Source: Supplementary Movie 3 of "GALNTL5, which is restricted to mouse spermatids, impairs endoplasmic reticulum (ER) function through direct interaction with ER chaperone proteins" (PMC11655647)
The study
GALNTL5 is normally made in mouse testis only in differentiating spermatids. The authors put it into GC-2spd(ts) cells, a cultured line derived from mouse spermatocytes that does not express it by itself, under a switch turned on by the chemical cumate, and ask what the protein does in the cells.

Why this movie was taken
It is part of the basic description of the inducible line GALNTL5-GFP/GC-2spd, here with cumate. Live cells at 37 °C and 5% CO2, single field, phase contrast (grey) merged with GFP (green). Green reports GALNTL5 fused to GFP. The movie begins 24 h after cumate was added; 258 frames, 10 min apart, about 43 h. The printed clock runs from 24h00m to 66h50m. The file repeats frames (1548 frames, about 264 distinct). No scale bar is visible in the frames seen. Companion movies show these cells without cumate, these cells with cumate in phase contrast only, and normal GC-2spd(ts) cells with cumate.

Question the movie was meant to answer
How do the shape, number and green signal of the cells change, if at all, while GALNTL5-GFP expression is induced?

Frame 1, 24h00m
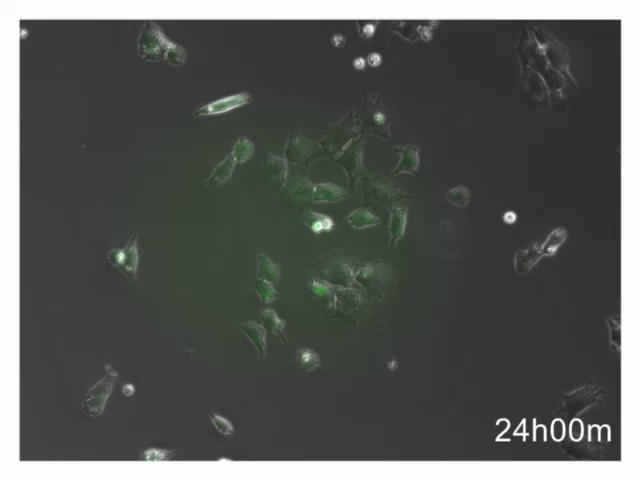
These are GC-2spd(ts) cells, an adherent line from mouse spermatocytes, engineered to make a protein that normally appears only later, in spermatids. In cumate switches generally, the drug releases a repressor from its operator and so permits transcription. GALNTL5 belongs by sequence to the family of Golgi enzymes that start mucin-type O-glycosylation, though other work has found no clear transferase activity for it. The movie asks whether making it changes cell shape, division or survival.

After 24 h of cumate, GALNTL5-GFP has already accumulated, so the start of induction is not recorded. Its level differs between cells: many hold a weak, diffuse signal, while one in the lower central island has a concentrated patch, possibly protein gathered in the secretory pathway or an aggregate. The fluorescence background is stronger around the central cells, so the dimness of peripheral cells may partly reflect uneven illumination.

Most cells are attached and look viable, either flattened in small islands with edge-to-edge contacts or spindle-shaped and paired, with ample free substrate for growth. A minority are round and phase-bright, and could be mitotic, loosely attached or dying; one frame cannot separate these. Nor can it attribute them to GALNTL5 without the no-cumate and parental-cell controls.

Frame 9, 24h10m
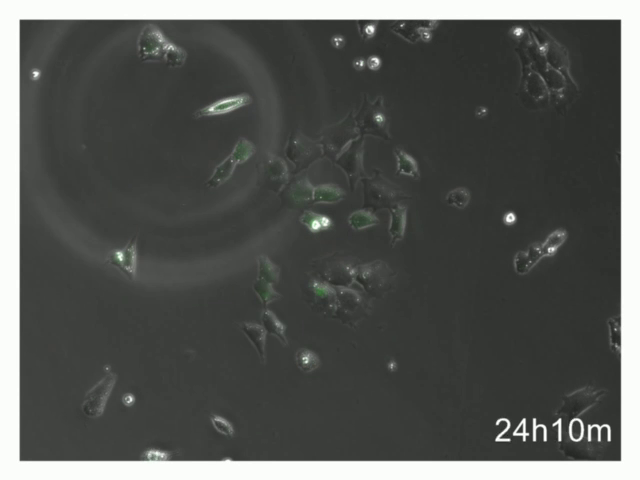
Little has changed in the cells themselves in 10 minutes, and the loss of GALNTL5-GFP signal is too fast and too uniform to be biology. GFP fusions usually turn over in hours, and here the haze over cell-free substrate vanishes in the same step as the diffuse signal of nearly every flat cell, so focus, illumination or background explains the drop better than protein breakdown. A flat cell that looks empty in this frame may therefore still hold the protein, and the real spread of expression cannot be judged from it. The patch in the lower central island persists, as does signal in several compact cells, so these probably hold most protein per area.

The islands keep their contacts. One small cell beside the central island has narrowed from a spiky polygon to a leaner shape, consistent with ordinary actomyosin-driven motility. Several round bodies have shifted or newly appeared, so some are probably loose cells or debris drifting in the medium. Bright granules stand out in the flat cells, but a focus shift could reveal existing vesicles. No division or death is evident.

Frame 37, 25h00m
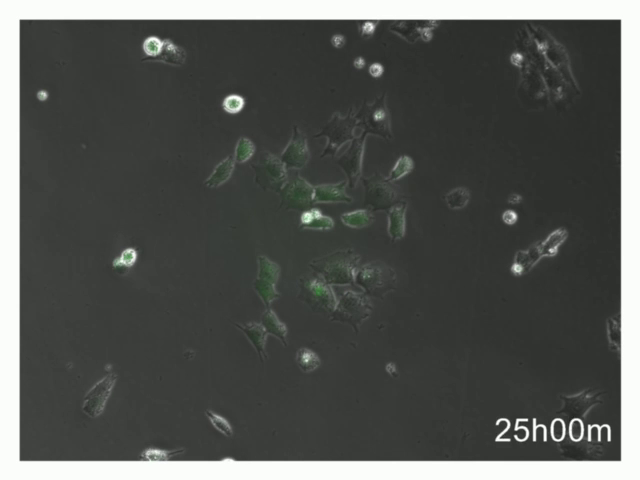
Many cells are pulling in their edges, and at least three round up, so contraction and loosened adhesion dominate this hour. The triangular cell at the left margin goes first, drawing in by 24h20m to a compact bright body beside a dimmer one. The isolated spindle cell shortens steadily into a phase-bright sphere over about 40-50 minutes, and one cell of the upper pair rounds abruptly around 24h40m. All three carry GALNTL5-GFP, but none has visibly divided or fragmented, so mitotic rounding and early detachment or death both remain possible.

In the central islands, cells separate at some contacts and leave spiky margins, probably retraction fibres still anchored to the substrate. Cells at the top of the upper island draw in too, with GFP close to the limit of detection, so their contraction cannot be used to separate GALNTL5 from a shared cause such as stress from the move to the microscope.

Diffuse GALNTL5-GFP is visible again in almost every central flat cell, above a haze that keeps fading, so most of this part of the culture is expressing. Rounding also concentrates signal without new synthesis.

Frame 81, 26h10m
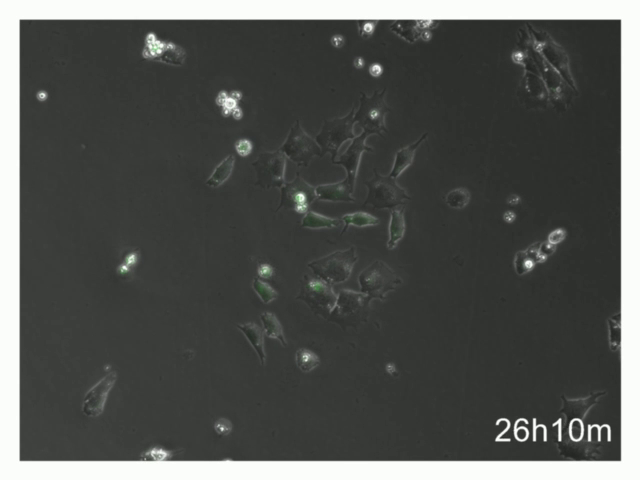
At least two of the cells that had rounded are now dying, probably by apoptosis. The isolated sphere stays smooth until 25h40m, then by 25h50m breaks into a cluster of bright lobes; the rounded cell of the upper pair does the same around 26h00m. In apoptosis generally, caspase cleavage of ROCK1 drives the forceful contraction behind such blebbing (PMC8087448). No paired, spreading daughters appear, so mitotic rounding now looks unlikely for these two.

New rounding continues in GALNTL5-GFP-positive cells: one left of the lower island by 25h20m, and one of the pair beside the upper island at 26h10m. The lower spindle cell, with weak GFP only in the first frame, also rounds, and the signal-poor pair on the right becomes lobed. GFP near the field's edge is hard to detect, so these do not show death without expression.

Two bright, GFP-positive round bodies, present since the start on a small cell below the upper island, pass at 25h10m onto the leftmost lower cell of that island. They are probably dead remains sticking to a living neighbour.

Contraction is not always fatal. A GFP-positive cell beside the upper island rounds, then respreads into a spindle, which suggests transient stress.

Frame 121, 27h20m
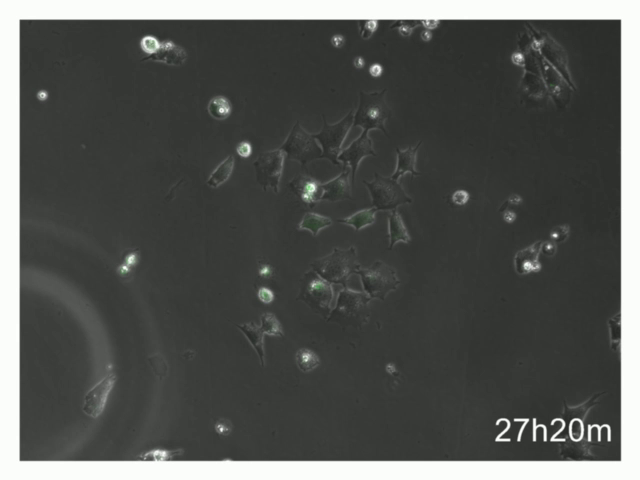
The dying cells are moving from blebbing into what looks like terminal swelling, probably secondary necrosis. The isolated sphere draws in its lobes by 26h30m, stays smooth and phase-bright until about 27h00m, then swells and loses refractility by 27h10m, leaving a granule beside a clear region. Actomyosin contraction has presumably failed, and water is entering through a damaged membrane. Some GALNTL5-GFP signal remains, so gross leakage is not shown. The cell of the upper pair has so far only smoothed, around 27h10m, and is still refractile. Apoptosis remains likely, but phase contrast cannot exclude another lytic death.

New rounding continues: the compact GALNTL5-GFP-positive cell left of the lower island becomes a bright ball by 27h10m, as does a lone cell right of the upper island, whose weak GFP was visible only in the first frame. Two GFP-positive cells below the upper island touch from 26h20m, then part abruptly by 27h10m and shorten, yet stay attached.

Diffuse GFP in spread cells is fading steadily, by about a fifth or more even in the brightest, and several flat cells drop below detection. Bleaching, less protein or changing focus could each explain that, so a dark cell is no longer evidence of a non-expressing one. No cell visibly divides.

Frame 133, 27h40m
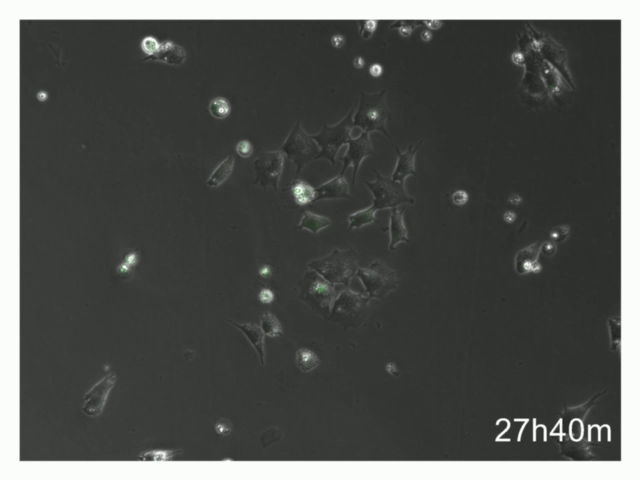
Death is spreading to more cells, and at least one moves quickly from rounding to blebbing. The GALNTL5-GFP-positive cell left of the lower island, a smooth bright ball at 27h20m, has a knobbly surface by 27h30m and is a smaller, compact sphere by 27h40m. That favours cell death over mitosis, since no daughters form, and probably reflects cortical contraction. Its GFP looks weaker, but brighter phase contrast could mask it, so I would not infer protein loss.

At the left edge of the upper island, the flat cell that took on the two bright GFP-positive bodies draws itself in beneath them and is a refractile mass by 27h40m. The brightest lobes are those older bodies, so the lobed look is not yet fragmentation of this cell. Its own diffuse GFP was clear before it contracted. Its neighbour stays spread and attached. The rounded GFP-positive cell just left of this island enlarges slightly and loses refractility, perhaps beginning the swelling seen in the isolated sphere.

Most island cells remain flat, with only local edge remodelling, so the losses are cell by cell, not a synchronous collapse.

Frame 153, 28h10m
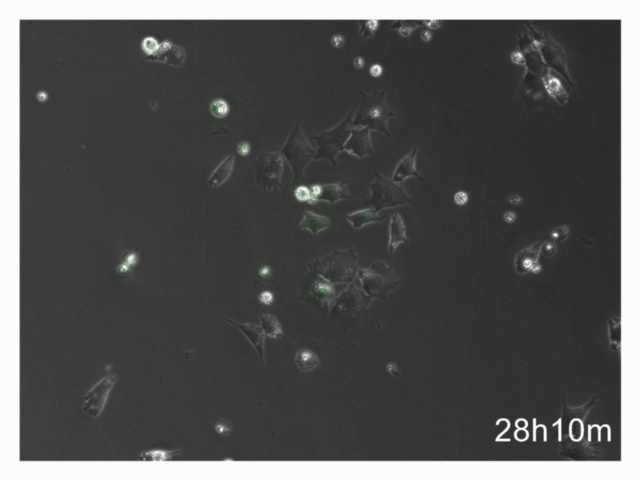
The cell at the left edge of the upper island finishes rounding with a short burst of blebbing, so it is probably starting to die. Small lobes stud its surface at 28h00m, and by 28h10m it is one large refractile ball. The GALNTL5-GFP-positive lobes beside it are the two older bodies it was carrying, now pushed against the neighbouring cell, so it has not broken into pieces and has not divided. The neighbour stays attached, though shorter.

In the upper-right cluster, a cell contracts from 28h00m into a compact, bright body in which GFP becomes visible, another candidate for death. The rounded cell left of the upper island, slightly swollen at 27h40m, collapses to a smaller, duller body, as expected if its membrane failed.

Elsewhere, living cells keep remodelling contacts. Two island cells close the gaps between them as one draws in its long tail, while the cells on the right narrow and lose contact with their broad neighbour. That probably reflects ordinary actomyosin-driven motility, though early retraction remains possible. The round cell farther right neither blebs nor divides.

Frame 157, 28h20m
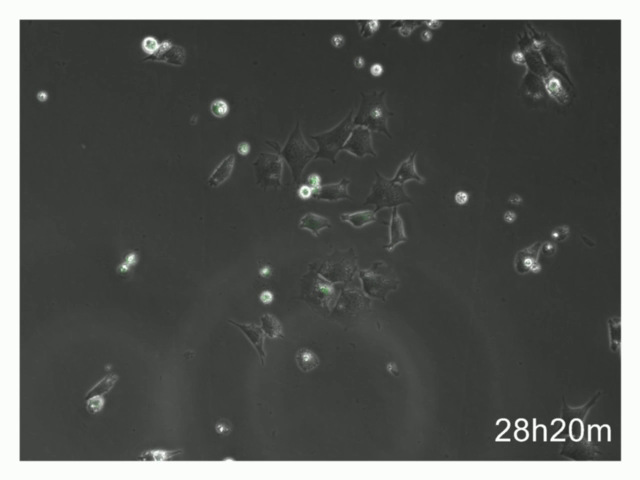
Rounding now reaches the lower-left group. The broad, elongated cell there has become a refractile ball against a narrow, still-spread spindle within 10 minutes. Probably two closely apposed cells were present and one let go of the substrate, though a single cell contracting unevenly, or a loose cell settling there, would look similar. GALNTL5-GFP appears in the ball where the flat outline showed almost none just before. A weak diffuse signal was there in the first frame, so contraction thickening the cytoplasm explains this better than new protein. It may be entering mitosis or dying.

Beside the upper island, the newly rounded cell tightens into a smooth, bright ring-edged sphere, and the two older GFP-positive bodies swing round to its other side. Blebbing has stopped and the sphere is intact, so it is still contracting rather than lysing. The adjoining cell stays spread.

The two right-hand cells touch their broad neighbour again through thin processes, so the contact loss I noted was brief, favouring motility over early death. A GFP-positive cell nearby narrows but remains attached.

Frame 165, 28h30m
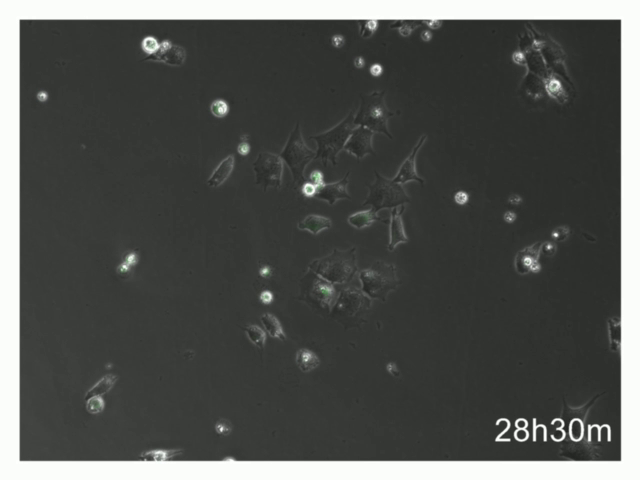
Contraction and protrusion are running side by side in different cells. Below and left of the lower island, the triangular cell draws in its long arms and becomes a compact oval within 10 minutes, while its neighbour narrows. Both still look attached, so this is probably actomyosin contraction with release of peripheral adhesions; it could precede rounding, but earlier contracted cells have respread.

The opposite happens right of the upper island, where the cell that rounded and respread earlier sends a long, thin process away from its broad neighbour without losing contact, which favours active motility. Its diffuse GFP was clear in the first hour or so and has since faded below detection, so it is an expressing cell that can still move. The GALNTL5-GFP-positive cell nearby pulls in its far tip and extends toward the same group, which says the same.

The round cell and the two older bodies beside the upper island shift with the adjoining cell as it reshapes, suggesting they stick to it; engulfment is not visible. The newly rounded lower-left cell is smoother and less refractile, but neither blebs nor divides, leaving its fate open.

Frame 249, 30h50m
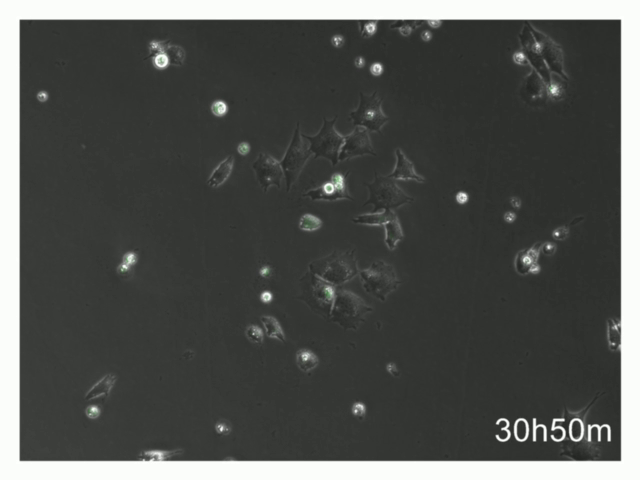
Contraction is leading to different outcomes in different cells, and none has visibly divided. The triangular cell below and left of the lower island goes from compact oval to a bright ball by about 29h00m, with GALNTL5-GFP visible once it is thick. It is a dull, granular sphere by 30h50m, so it is probably dying; its neighbour stays attached. The GFP-positive cell below the upper island shortens, briefly re-extends around 29h40m-30h00m, then becomes a compact, refractile oval. This suggests failing adhesion, although it is neither blebbing nor detached. The cell to its upper right, whose GFP has faded from view, pulls in its long process and is compact by 30h00m, then respreads into a triangle by 30h50m, so it probably kept enough adhesion to recover.

At lower left, the GFP-positive ball shrinks and separates from the spindle, which stays spread. That supports two neighbouring cells, with one probably dying, over one cell contracting unevenly or mitosis.

The sphere and the older bodies beside the upper island now lie over their neighbour, which has extended beneath them; they adhere, but engulfment is still not evident. The new round body below the lower island is probably a loose cell that drifted in and settled, so it should not be counted as growth.

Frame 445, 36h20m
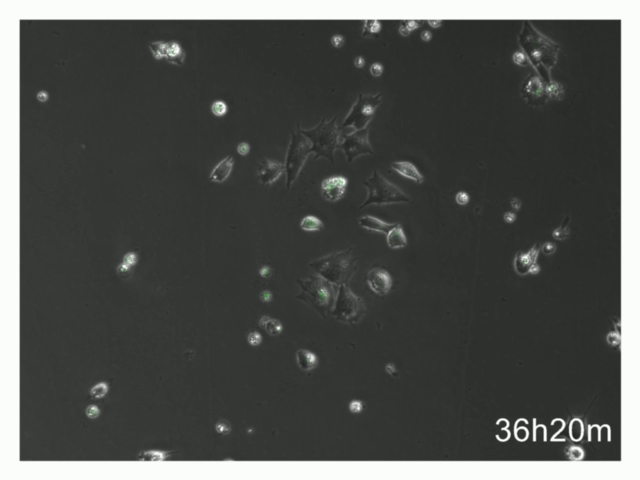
The culture keeps losing spread cells, and none visibly divides in these five and a half hours. The sphere beside the upper island swells and loses refractility between 31h30m and 33h00m, and the rounded cell of the upper-left group does the same at about 32h30m, so both are probably lysing. The cell beneath the sphere and older bodies stays spread until 33h30m, then by 34h30m collapses with them into one granular, GALNTL5-GFP-positive mass. It is probably dying too, which makes clearance by this neighbour unlikely. The broad cell at the lower right rounds within 10 minutes, by 32h30m, and remains a sphere almost four hours later, too long for ordinary mitosis. The last attached cell below and left of the lower island rounds by about 33h30m, later looks lobed and ends clear around a bright clump.

Contraction can also be slow: the right-hand cell of the lower island shrinks over hours into a refractile dome, while the one with the GFP patch stays spread. Since almost all these cells showed diffuse GFP early on, the difference lies in level or resilience rather than presence of the protein.

The cell right of the upper island compacts, then elongates again, showing recovery. The GFP-positive oval below that island neither blebs nor detaches, and the lower-left spindle contracts by the end.

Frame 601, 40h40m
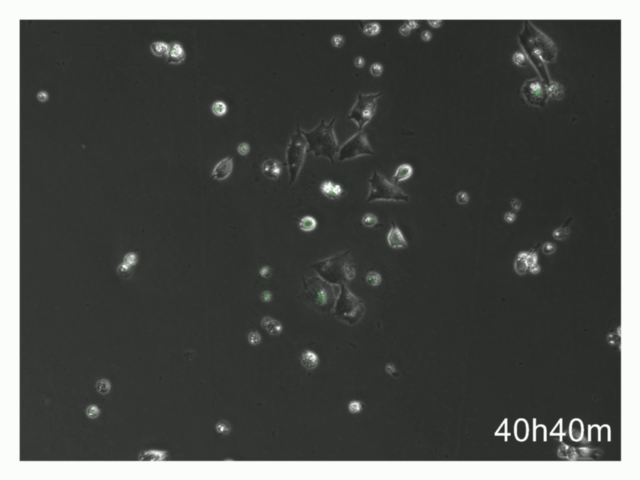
Several contracted cells are now dying, while one long-rounded cell comes back down. The dome beside the lower island, which took hours to shrink, becomes a bright, knobbly ball by 37h00m and a smaller, dull sphere from 38h30m, so its slow contraction was a prelude to probable apoptosis. The flat cell left of the upper island rounds by 37h00m, then dulls around bright granules, probably as its membrane fails.

The lower-right sphere stays round until about 38h00m, over five hours in all. It then becomes a granular, lobed mass, and from 40h00m one part flattens and pushes out a thin process. A dead cell would not respread, so this was prolonged, reversible contraction or a stalled, abnormal mitosis; the lobes do not resolve into two clear daughters.

The slender cell of the pair below the broad triangular cell lets go of its partner and becomes a small sphere; the partner stays attached. Right of the upper island, the cell that kept recovering shortens into a teardrop still tethered to the broad cell.

The dome and slender cell show GALNTL5-GFP again once compact. Both had diffuse signal early in the recording, so thickening makes faded protein visible, unless some is autofluorescence. The cell with the GFP patch stays spread.

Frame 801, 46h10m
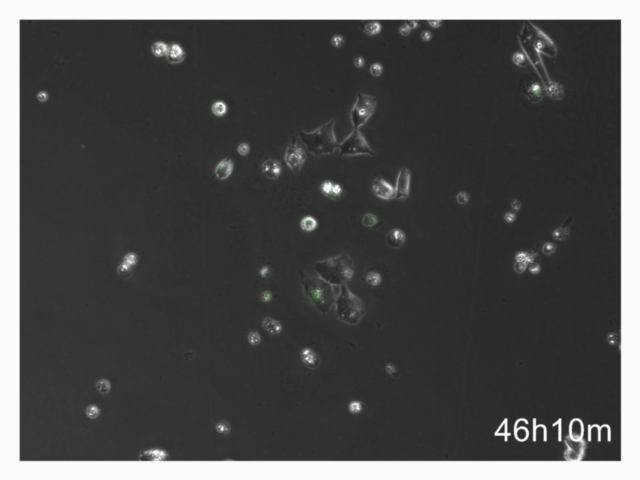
Death is now reaching some of the best-spread cells, while others contract and recover. The broad triangular cell right of the upper island holds its shape until about 43h20m, then pulls in within an hour to a refractile, granular body. Its teardrop neighbour does the opposite, lengthening from 41h30m into a slim upright cell. These cells touched and share the same medium, so the difference probably lies in each cell's own stress level or adhesion strength. The lower-right cell that had begun to respread is a low, drawn-out shape at 42h00m, but draws in again by 44h00m.

The GFP-positive partner below the triangular cell, still attached at 42h30m, is a bright, knobbly ball by 43h20m and a dull sphere by 44h20m. That fast loss of refractility suggests its membrane is failing soon after contraction. The GFP-positive oval below the upper island blebs from 45h40m to 46h00m and is smooth again at 46h10m, so its cortex is still contractile.

The leftmost cell of the upper island wrinkles, turns granular and shrinks from 44h20m. It shows little GALNTL5-GFP now, but carried diffuse signal in the first hour, so it is not a GFP-negative loss. The three lower-island cells stay attached. No division is visible.

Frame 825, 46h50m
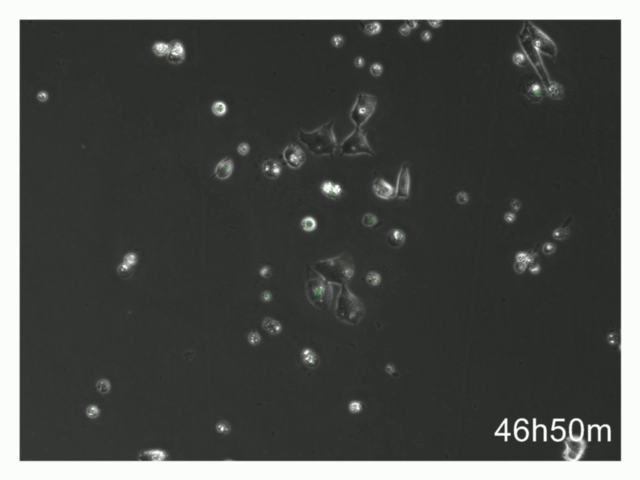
The leftmost cell of the upper island is completing its detachment, and a GALNTL5-GFP-positive cell in the lower island is starting to contract. The upper cell stays wrinkled and angular through 46h40m, then by 46h50m is a round, granular body with a smooth rim, parted from its broad neighbour. That step after slow shrinkage suggests its last adhesions failed under cortical tension. It is probably dying, though it is not yet blebbing. It shows no obvious GFP when round, although diffuse signal was detectable in it early on, so its protein level has stayed low or fallen. Its neighbour keeps spread, spiky margins.

Over the same last step, the GFP-positive lower-island cell draws in its outer edge and becomes a shorter oval with a thin process left at its upper corner. Its signal looks more concentrated, as expected from thickening without new synthesis. This cell has held the brightest GFP patch since the start and was among the last to contract, so a visible patch does not bring early death, but nor does it protect. It remains attached and could respread. No cell divides.

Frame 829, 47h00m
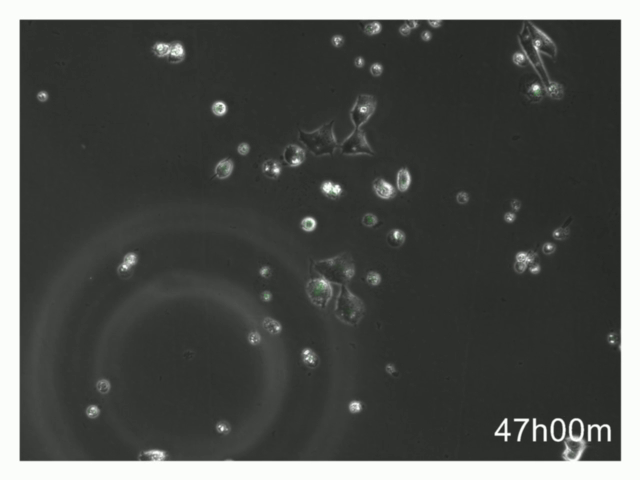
Contraction is overtaking two more cells that had seemed secure. The slim upright cell right of the upper island pulls in its tapered ends and becomes a short, refractile oval within 10 minutes, separating from the granular body at its base. The recovery I described at 46h10m was therefore only temporary. Its adhesions probably gave way under cortical tension, although this cell has respread before, so death is not yet certain.

The GALNTL5-GFP-positive cell of the lower island goes on contracting into a rounder, brighter, granular body with its signal concentrated centrally, which makes respreading less likely. Its two neighbours stay flat, so the loss remains cell by cell. Left of the upper island, a small GFP-positive oval cell keeps its shape and its thin tether, so a partly contracted cell can hold on to the substrate while others let go.

The round bodies at lower left are unchanged beneath the broad rings, which are optical, and no cell divides.

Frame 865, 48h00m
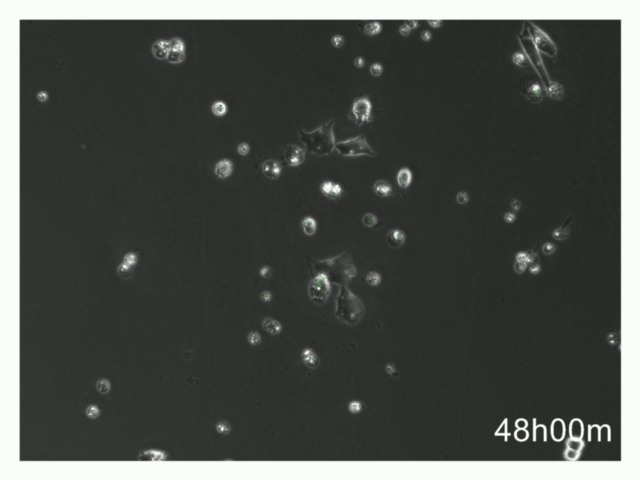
Another spread cell in the upper island is contracting and losing contact, while its neighbour reshapes. The uppermost cell stays broad until 47h10m, shortens at 47h20m, then by 47h30m is a refractile oval pulling away on thin strands, probably retraction fibres. Cortical tension has presumably overcome its adhesions. Weak GALNTL5-GFP becomes visible inside it as it thickens. The triangular cell below, released from this contact, flattens against the broad cell, consistent with lost tension.

The GFP-positive lower-island cell compacts further around a bright GFP spot, so respreading looks still less likely; its neighbours remain spread. The oval below the upper island, refractile for hours, puts out a clear rounded blister at 48h00m, probably as its membrane begins to fail. The small oval left of that island has rounded by then. Beside the rounded upright cell, the granular body shrinks abruptly by 47h20m, probably continuing to die.

In the upper-left group, one rounded body swells and turns clear at 47h10m. Its three bodies match the three seen there since about 31h00m, so they are neighbours dying together, not one cell fragmenting or dividing. The double body beneath the clock is probably also two neighbours, rounded against each other.

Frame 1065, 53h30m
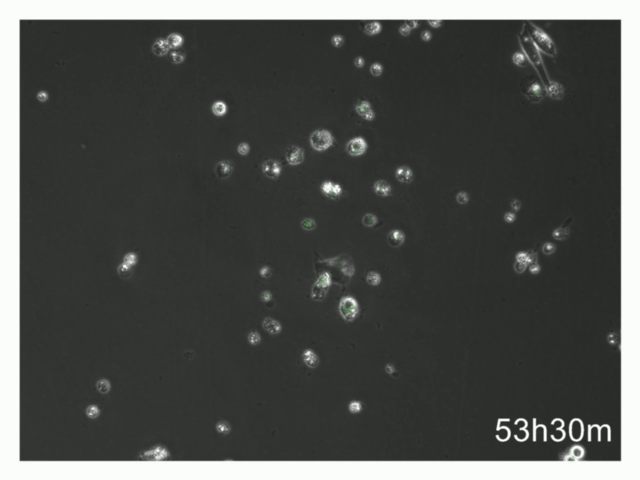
The upper island has now lost its last spread cells, and the lower one is following. The broad and triangular cells hold until about 49h30m, then draw in their spikes and part by 49h50m; both are round by 50h10m. Losing anchorage so close together suggests shared stress or lost mutual support. In the lower island, the right-hand cell contracts from 51h40m into a bright ball; only the broad cell there remains flat.

Cells that contracted earlier go on to die. The GALNTL5-GFP-positive oval below the upper island, already blistered, collapses to a small dull body by 50h40m; the small oval left of that island turns clear around a bright clump at 49h30m, and the formerly upright cell loses refractility by 50h40m. Their membranes have probably failed. The first oval's remnant keeps its GFP, so some fusion protein may be membrane-bound or aggregated, though autofluorescence is possible.

The uppermost cell blebs from about 48h30m, then shrinks, with clearer GFP by 51h40m. The upper-left bodies move apart without respreading. Of the two round bodies beneath the clock, only the lower shows GFP, which daughters of one division would share, so they are more likely two neighbours.

